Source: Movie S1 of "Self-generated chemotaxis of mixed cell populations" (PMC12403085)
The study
The authors combine mathematical modelling with experiments on mixtures of two mouse immune cell types, mature dendritic cells (DCs) and activated T cells, to ask how mixed cell populations migrate in the presence of the chemoattractant CCL19.

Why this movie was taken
It shows the basic experiment with both cell types and no knockout. A straight, shallow PDMS microchannel (about 4.5 µm high) was first filled with CCL19 from one reservoir and left 2 to 3 h to become uniform; there is no large external CCL19 reservoir along the channel. A pelleted mixture of DCs and T cells was then added at the opposite end. DCs (blue) derive from Hoxb8 progenitors expressing LifeAct-GFP, an F-actin label, and were matured with LPS; T cells (red) come from spleens of mTmG reporter mice. Three strips show the same field: merge (top), T cells (middle), DCs (bottom). Widefield fluorescence, 10x objective, one image every 30 s; the printed clock runs from 0 to 2 h 30 min 30 s. Scale bar 50 µm.

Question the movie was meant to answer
How do the two cell populations move and distribute along the channel over time, relative to each other?

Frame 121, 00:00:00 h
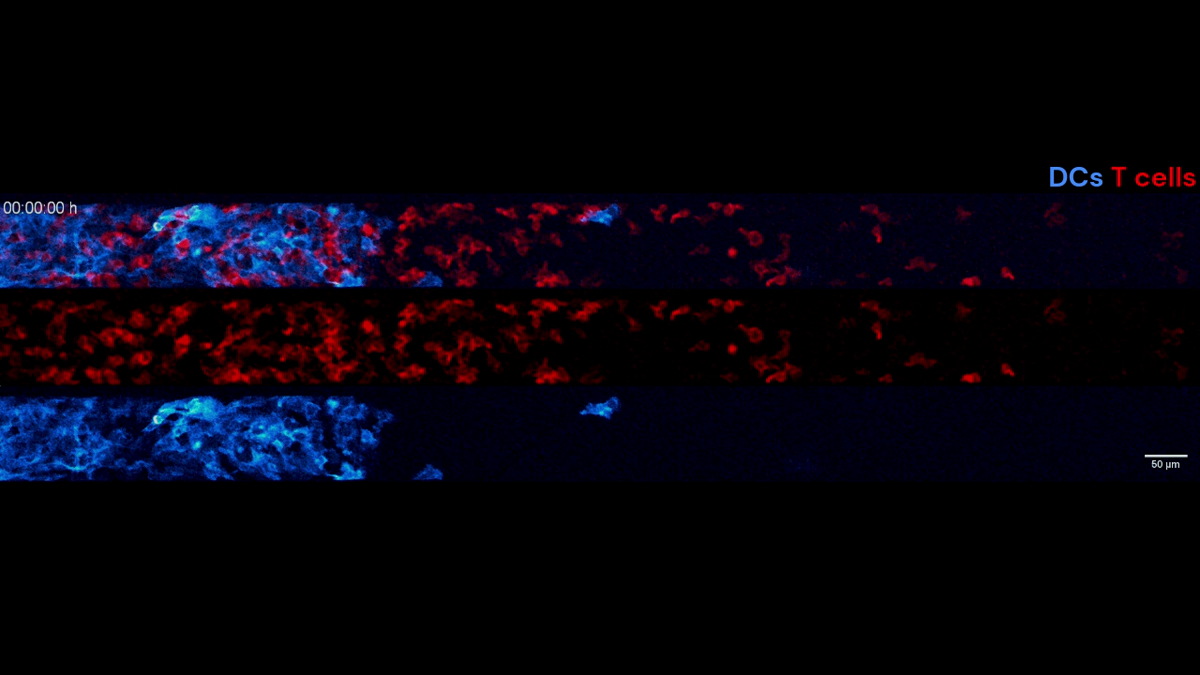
Two CCR7-bearing leukocyte types share a confined channel that forces amoeboid crawling, driven by actin at the front and contractility at the rear. In lymphoid tissue, CCR7 and its ligand CCL19 help bring mature DCs and T cells together. Here CCL19 starts out uniform, so it offers no initial direction. Earlier work showed that mature DCs internalise CCL19 with CCR7, depleting it locally and creating a gradient they then climb. The experiment asks how T cells distribute when they share that chemokine field: they might follow DC-made gradients, make their own, or simply disperse.

At clock zero the populations are already unevenly distributed. DCs form a dense, interlocking mass toward the loading end, with an abrupt leading edge and only a couple of cells ahead of it. T cells are mixed through this mass but also extend roughly 900 µm beyond it, thinning with distance. Many are irregular or elongated, consistent with active motility. The isolated DC, about 250 µm ahead, has a broad, F-actin-rich end facing the open channel and a narrower end behind, so it is probably polarised forward. The T cells' lead could reflect faster crawling, guidance or uneven loading; one frame cannot separate these, nor reveal CCL19 itself.

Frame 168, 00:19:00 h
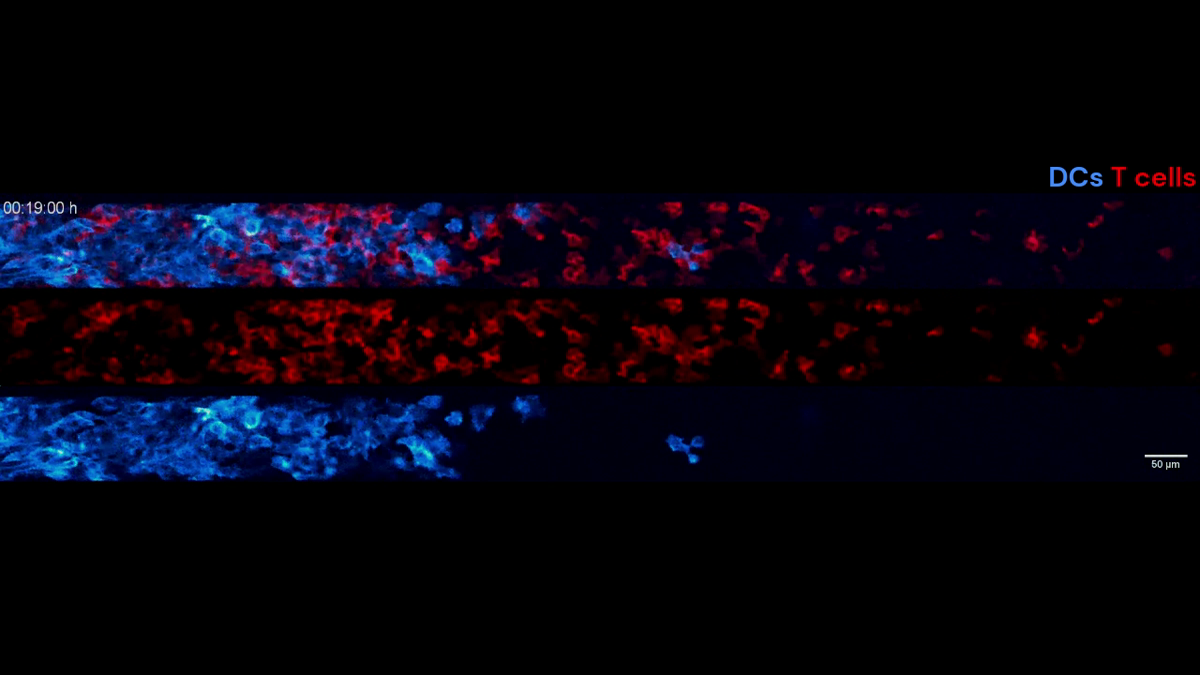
The DCs are now migrating down the channel as a cohort, and the T cells are moving with them rather than simply spreading out. The main DC edge advances about 80 µm (roughly 4 µm/min) and stays fairly steep, although a few DCs have separated ahead of it. The lone DC travels about 100 µm at a similar pace, supporting its earlier forward polarity; it crosses the channel while reshaping from compact to elongated to branched, as expected of amoeboid cells extending and retracting F-actin-rich protrusions.

T cells thin out at the DC-filled loading end and now concentrate in the forward half of the DC mass and beyond it, including around the lone DC. This fits CCL19 depletion behind the DCs producing a gradient that both cell types sense, but CCL19 is not imaged. Crowding could also push cells into open space, and the T cells near the lone DC may be there by chance. The farthest T cells remain sparse, although some may have left the field.

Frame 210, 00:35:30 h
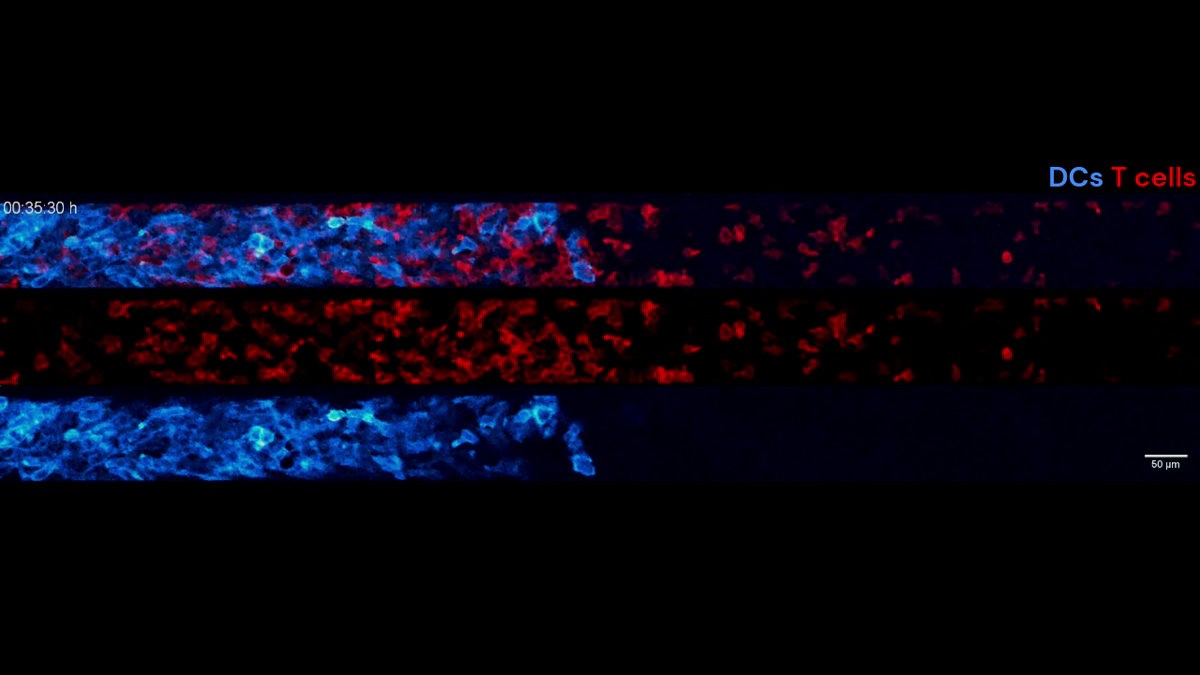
The DC cohort is now tightening as it advances: its main edge gains roughly 115 µm in 16.5 min (about 7 µm/min, faster than before), overtaking scouts that had stalled ahead. Meanwhile cells beyond it turn back. The lone DC stops progressing, lingers for about eight minutes while changing shape, then crawls back roughly 115 µm to the advancing front. A second, very dim DC far ahead also reverses and covers over 150 µm toward the front at about 14 µm/min. Forward polarity ahead of the edge was therefore not lasting guidance. In a self-generated gradient, cells ahead of the sink should meet nearly uniform CCL19 and lose direction, while those at the edge are steered forward; that would keep the front steep. Chance or contact could also explain two reversals.

Some T cells reverse too. Part of the group around the lone DC leaves before it does and runs back about 150 µm to the DC edge at some 15 µm/min, while others run on ahead. T cells therefore roam both ways beyond the edge but shift forward with the DCs behind it, and they now crowd most densely in the front part of the DC mass. Crowding alone should push them outward, so their return fits random roaming ahead and steering at the edge better.

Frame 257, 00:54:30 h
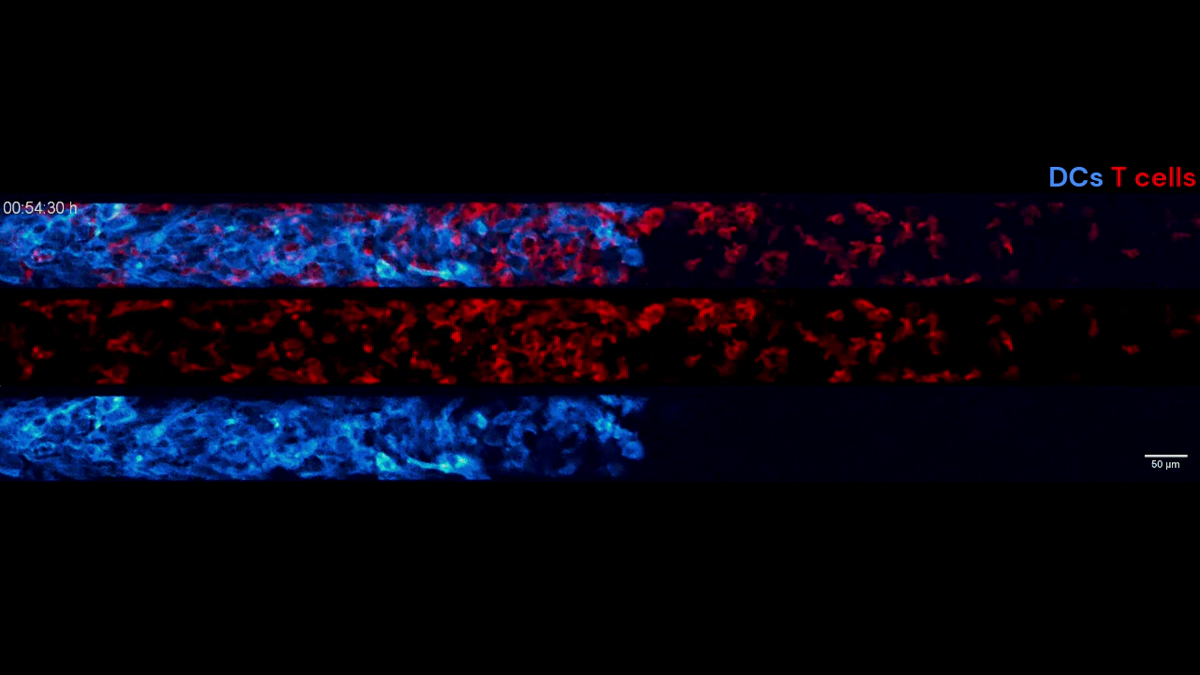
The DC front now advances in fits and starts, while more T cells occupy the channel ahead of it. The main DC edge first draws level with its scouts, nearly stalls from about 38 to 48 min, then resumes at roughly 6 µm/min, for a net gain of about 100 µm. The tightening and speed-up I described earlier were therefore not sustained, although DCs deeper in the mass keep moving forward at 4-5 µm/min.

Just behind the leading DCs, T cells pack a DC-poor zone about 130 µm long. In a channel this shallow, the two cell types probably compete for floor space, so T cells fill the gaps between DCs. A dense T-cell cluster builds up along one wall at the stalled front, then loosens before the DCs speed up; it may have obstructed them, but the timing alone cannot show that.

T cells are now more numerous for about 300 µm ahead of the DCs, yet traffic there runs both ways: about half of the paths go forward and nearly a third go back, some for over 100 µm. Their lead is therefore not a steady outflow. Fast roaming with only a weak forward bias could maintain it, as could CCL19 depletion diffusing a little beyond the DC edge.

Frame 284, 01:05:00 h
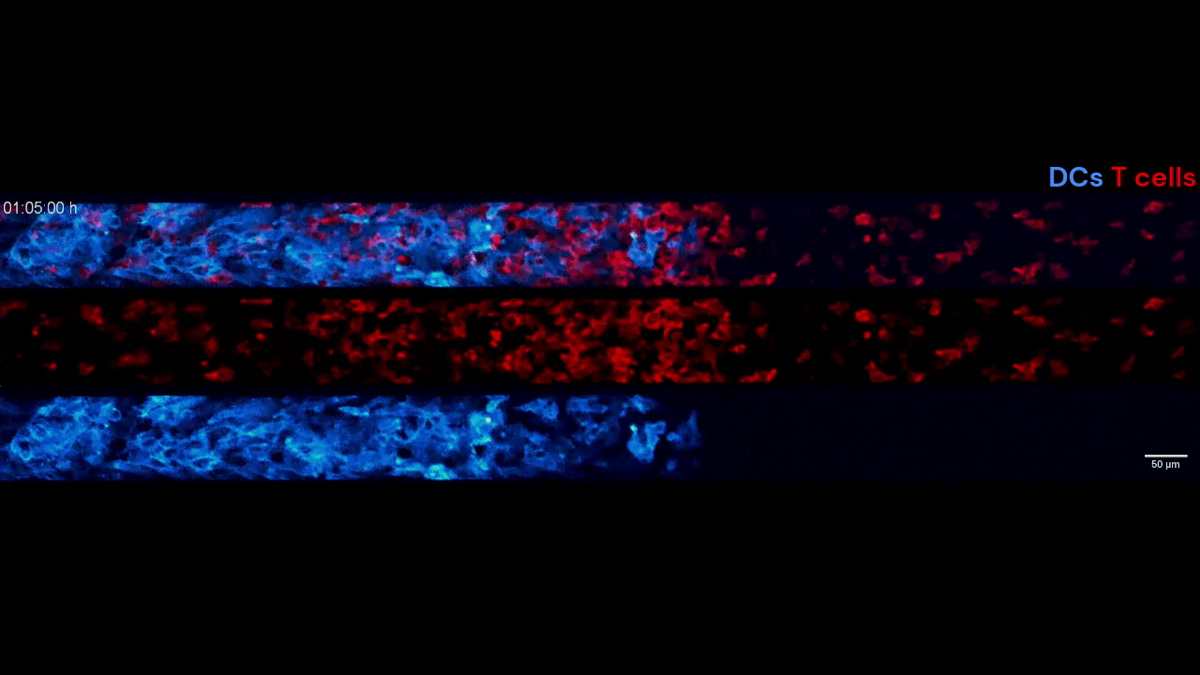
The T cells are consolidating into a compact band at the head of the mixed population, partly because cells ahead come back to it. A loose T-cell group returns from more than 200 µm ahead, closing about 150 µm in 7 min, and merges with the cells around the DC leaders at about 01:01. T cells then end roughly 35 µm beyond most leading DCs with a fairly steep front, while others stay scattered further down the channel. Crowding alone would push cells outward and give a graded outflow, so an edge built partly by returning cells favours retention near the DCs, as a shared gradient would give.

The leading DCs gain about 65 µm (6 µm/min), and DCs deep in the mass still crawl at nearly 5 µm/min; just behind the T-cell-rich zone they slow to about 3 µm/min. The edge of the densest DCs therefore shifts little as cells thin out into the zone ahead, which lengthens from about 130 to 240 µm and fills with T cells. CCL19 uptake by DCs could shape the cue from behind, since a small, diffusible chemokine can equilibrate over hundreds of micrometres in minutes. T-cell uptake could contribute too; packed T cells may also slow the DCs entering them.

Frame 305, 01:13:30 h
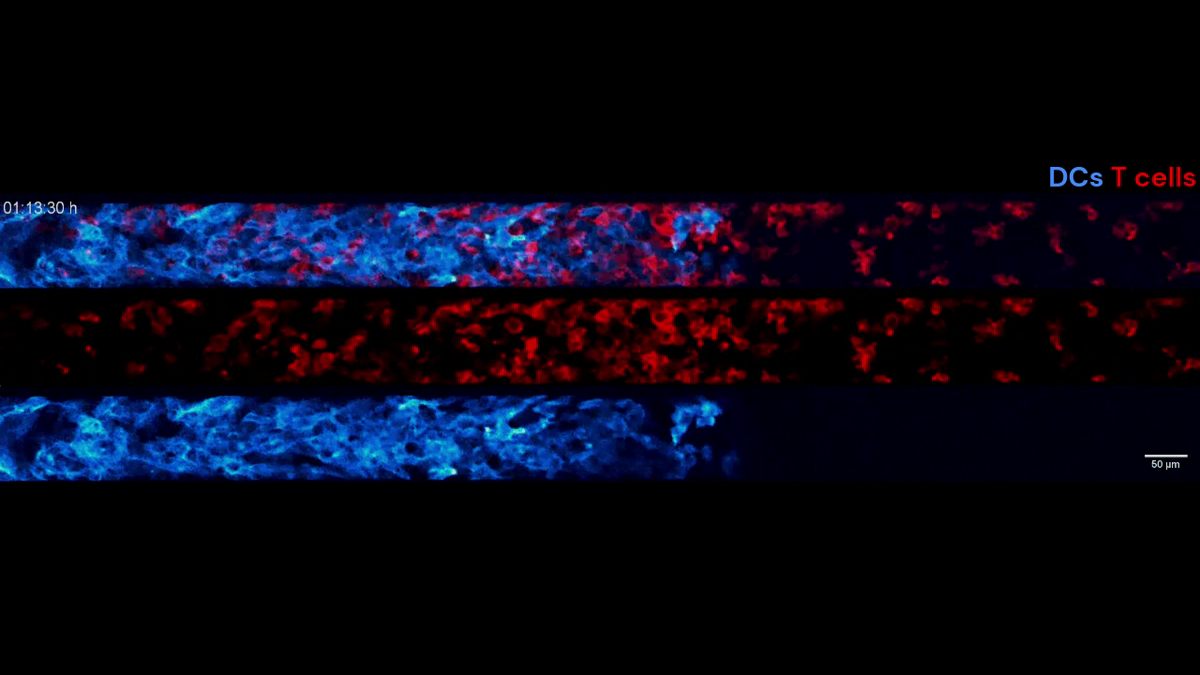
The trailing DCs now catch up with their leaders by crawling into the T-cell-rich zone. By about 01:09:30, dim, elongated DCs thread through most of it, while the leaders gain only about 25-40 µm in 8.5 min and nearly stall early on. A T-cell-filled gap of a few tens of micrometres remains behind the leaders. T cells stay dense here as DCs enter, so they are at most a leaky obstacle to the DC bulk.

The T-cell band loosens at its front. Cells stream ahead, especially along one wall, leaving a graded fringe roughly 100 µm beyond the leading DCs. The steep T-cell edge I took as favouring a shared gradient was therefore transient and weak evidence. T cells still concentrate around the DC front, as a DC-made CCL19 gradient would predict, but crowding remains possible.

Two large, rounded T-lineage cells barely move while neighbours pass, so active crawling, rather than bulk flow, probably drives this reshuffling, unless those cells are wedged.

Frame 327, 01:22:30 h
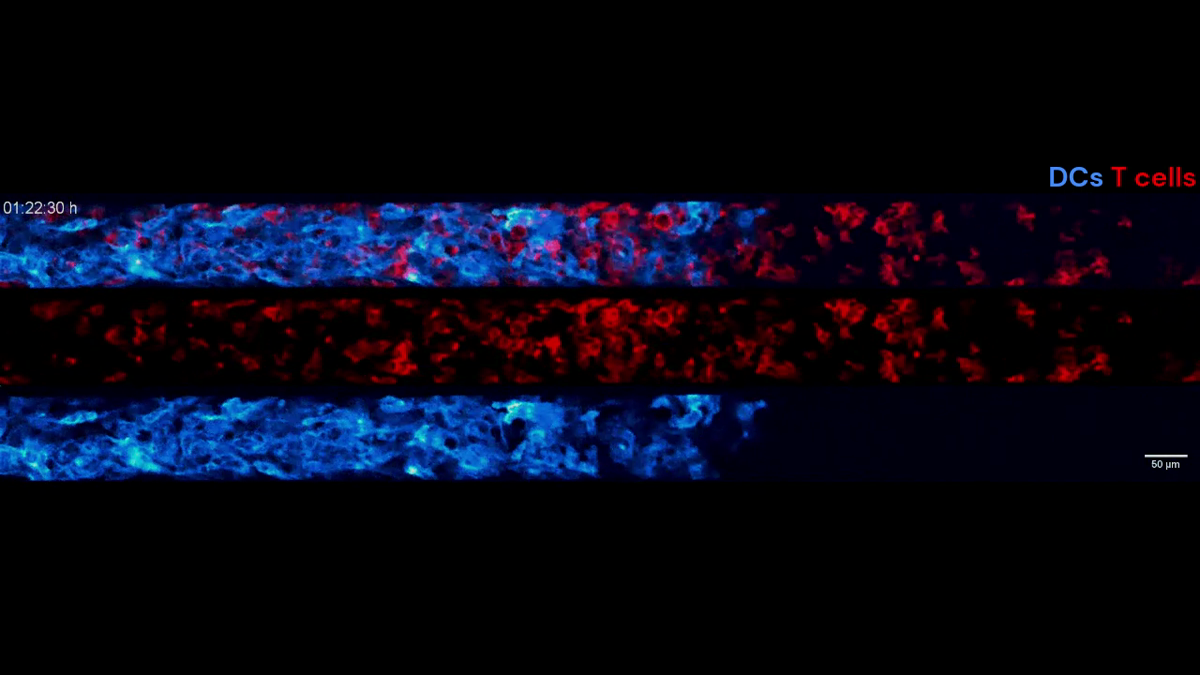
The T cells are spreading further ahead of a DC front that has nearly stopped. A few DCs probe about 40 µm forward along one wall by 01:18:00, then make no further headway, while the main group of leaders stays roughly in place. Trailing DCs fill more of the gap behind them, so the front becomes less fragmented. A straight, stationary step in LifeAct signal further back is probably an image seam, so the DC-poor zone in my earlier notes may have looked emptier than it was.

T cells stay densest among the front DCs, but others gather into loose groups about 130-270 µm ahead of the main DC edge, beyond the earlier 100 µm fringe. These groups form and reshape within minutes, so they are probably transient traffic. T cells evidently do not need the DC edge to advance at their pace. Depletion diffusing ahead of the DCs could still guide them, as could their own CCL19 uptake, but faster crawling or crowding remains possible.

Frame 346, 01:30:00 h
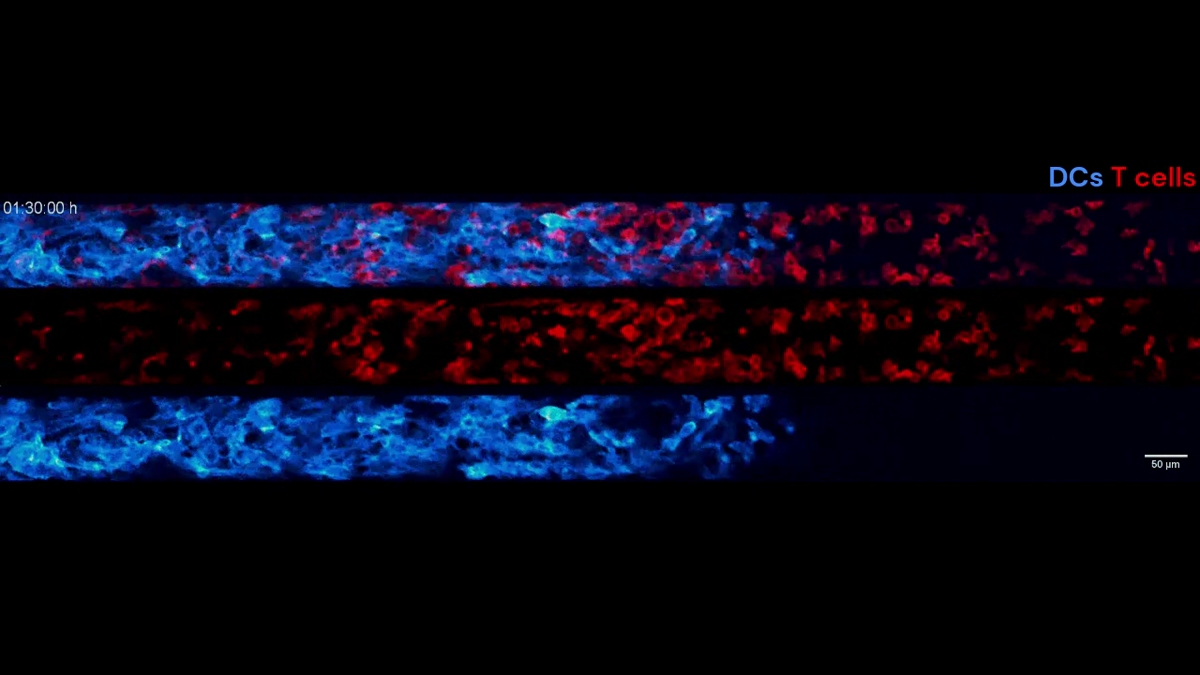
The DC front has resumed its advance, so the previous slowdown was a pause. The main DC edge gains about 50 µm in 7.5 min (roughly 7 µm/min), mostly by 01:26:30, then slows. One dim scout gains about 30 µm and stalls just ahead. As earlier, DCs crawl up behind a scout that fails to run away from them, consistent with guidance being strongest near the CCL19 sink the DCs make, although T cells in its path could also hold it back.

The T cells keep their lead without forming a second front, because they move both ways in it. Their compact group ahead of the DCs breaks up and regroups within about two minutes, and part of it runs back about 80 µm in 4.5 min (18 µm/min) until it meets the DC edge, while others move on. By 01:30:00 the rest are separate cells over some 250 µm. Deep in the DC mass, a few T cells also run backward about 55 µm, so steering there is not absolute. T cells remain densest among the front DCs and sparse toward the loading end. Fast roaming ahead, with forward bias returning at and behind the DC edge, would keep them loosely with the DCs.

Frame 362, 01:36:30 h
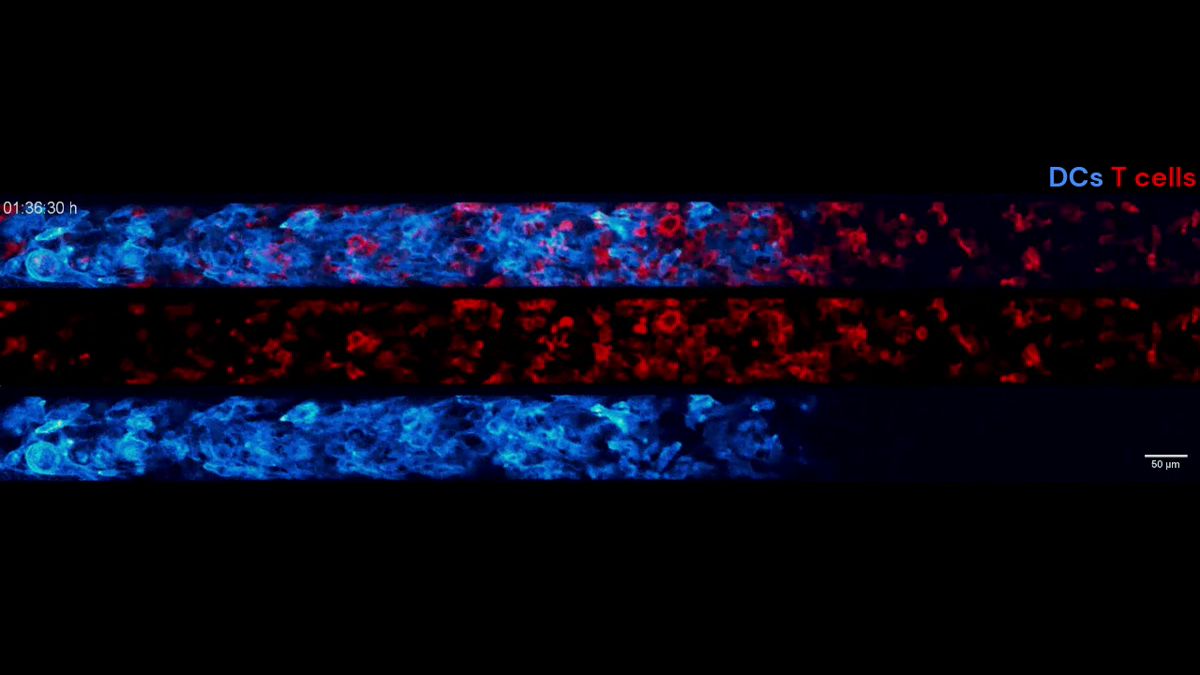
The DC front has paused again while DCs behind it keep crawling, so the cohort compacts from within. The main edge gains only about 15 µm in 6.5 min, with dim DC signal slightly beyond it, and DCs in the frontmost 120 µm hardly move, yet those further back advance at about 4-6 µm/min. One LifeAct-bright DC about 200 µm back is faster still, covering some 60-70 µm (about 10 µm/min). Its broad rear narrows to an actin-bright tip as the body shifts into its forward end, probably a contractile rear driving amoeboid movement. A rounded T cell beside it moves less than 10 µm, more support for active crawling over bulk flow.

Forward motion through so much of the mass suggests that directional cues reach well beyond the outermost DCs, although polarity kept along a narrow channel or crowding from behind could also sustain it. T cells remain densest in the DC-poor pocket behind the front and just ahead of the edge, and become sparser down the channel. The straight end of their dense zone jumps from image to image, so it is probably an imaging artefact and not a T-cell front. They still travel loosely with the DCs; guidance and crowding both remain possible.

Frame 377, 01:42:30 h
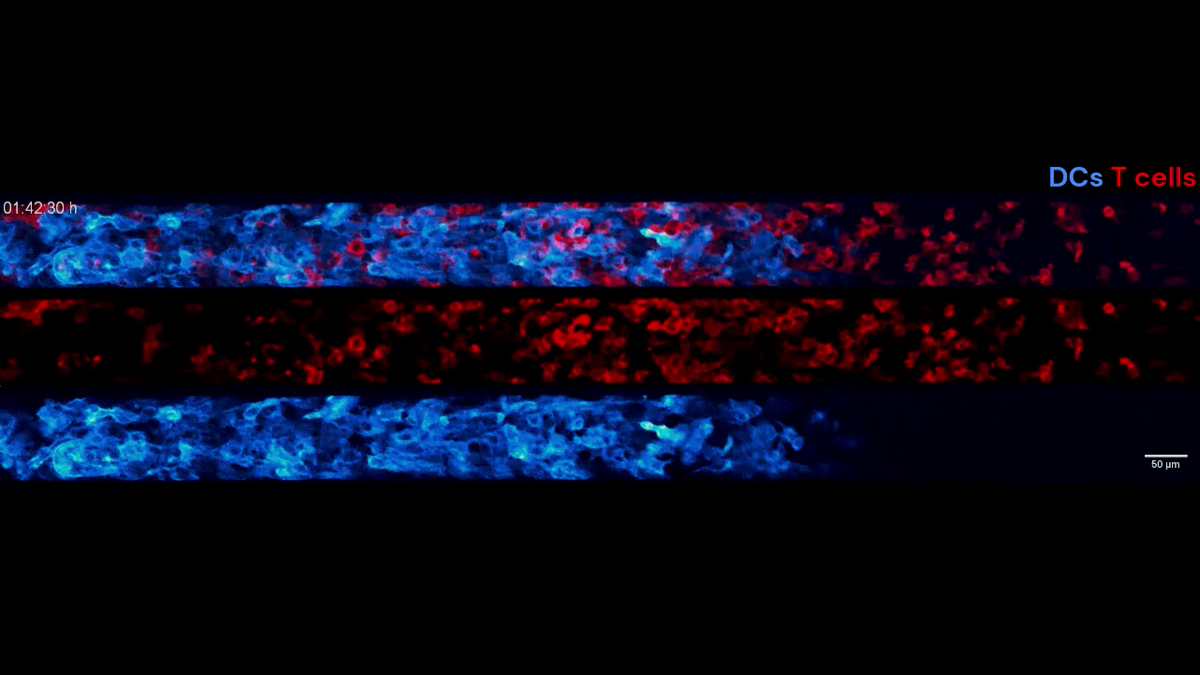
The DC column now moves more evenly, with the front creeping at about the same pace as the mass behind it. The main DC edge gains about 25 µm in 6 min (roughly 4 µm/min), with dim DC signal a few tens of micrometres beyond it, and most DCs behind it also advance at about 3-5 µm/min. The compaction I saw during the pause has therefore largely ended. The LifeAct-bright DC is an exception: it keeps advancing at about 9 µm/min, trailing a narrow, actin-rich rear and spreading a broad front into the DC-poor pocket. Its sustained polarity suggests that it still senses direction well behind the edge, probably from remaining CCL19, although open space ahead could also steer it.

A large, rounded T-lineage cell holds its place as this DC comes up and squeezes past it, first leaving a cell-shaped void in the LifeAct signal. A stationary T cell is therefore something DCs can go around, which weakens the idea that individual T cells stall the front.

T cells remain dense in gaps among the front DCs, while another loose group gathers about 130-270 µm ahead. Such groups keep recurring, but nothing shows that they are held together.

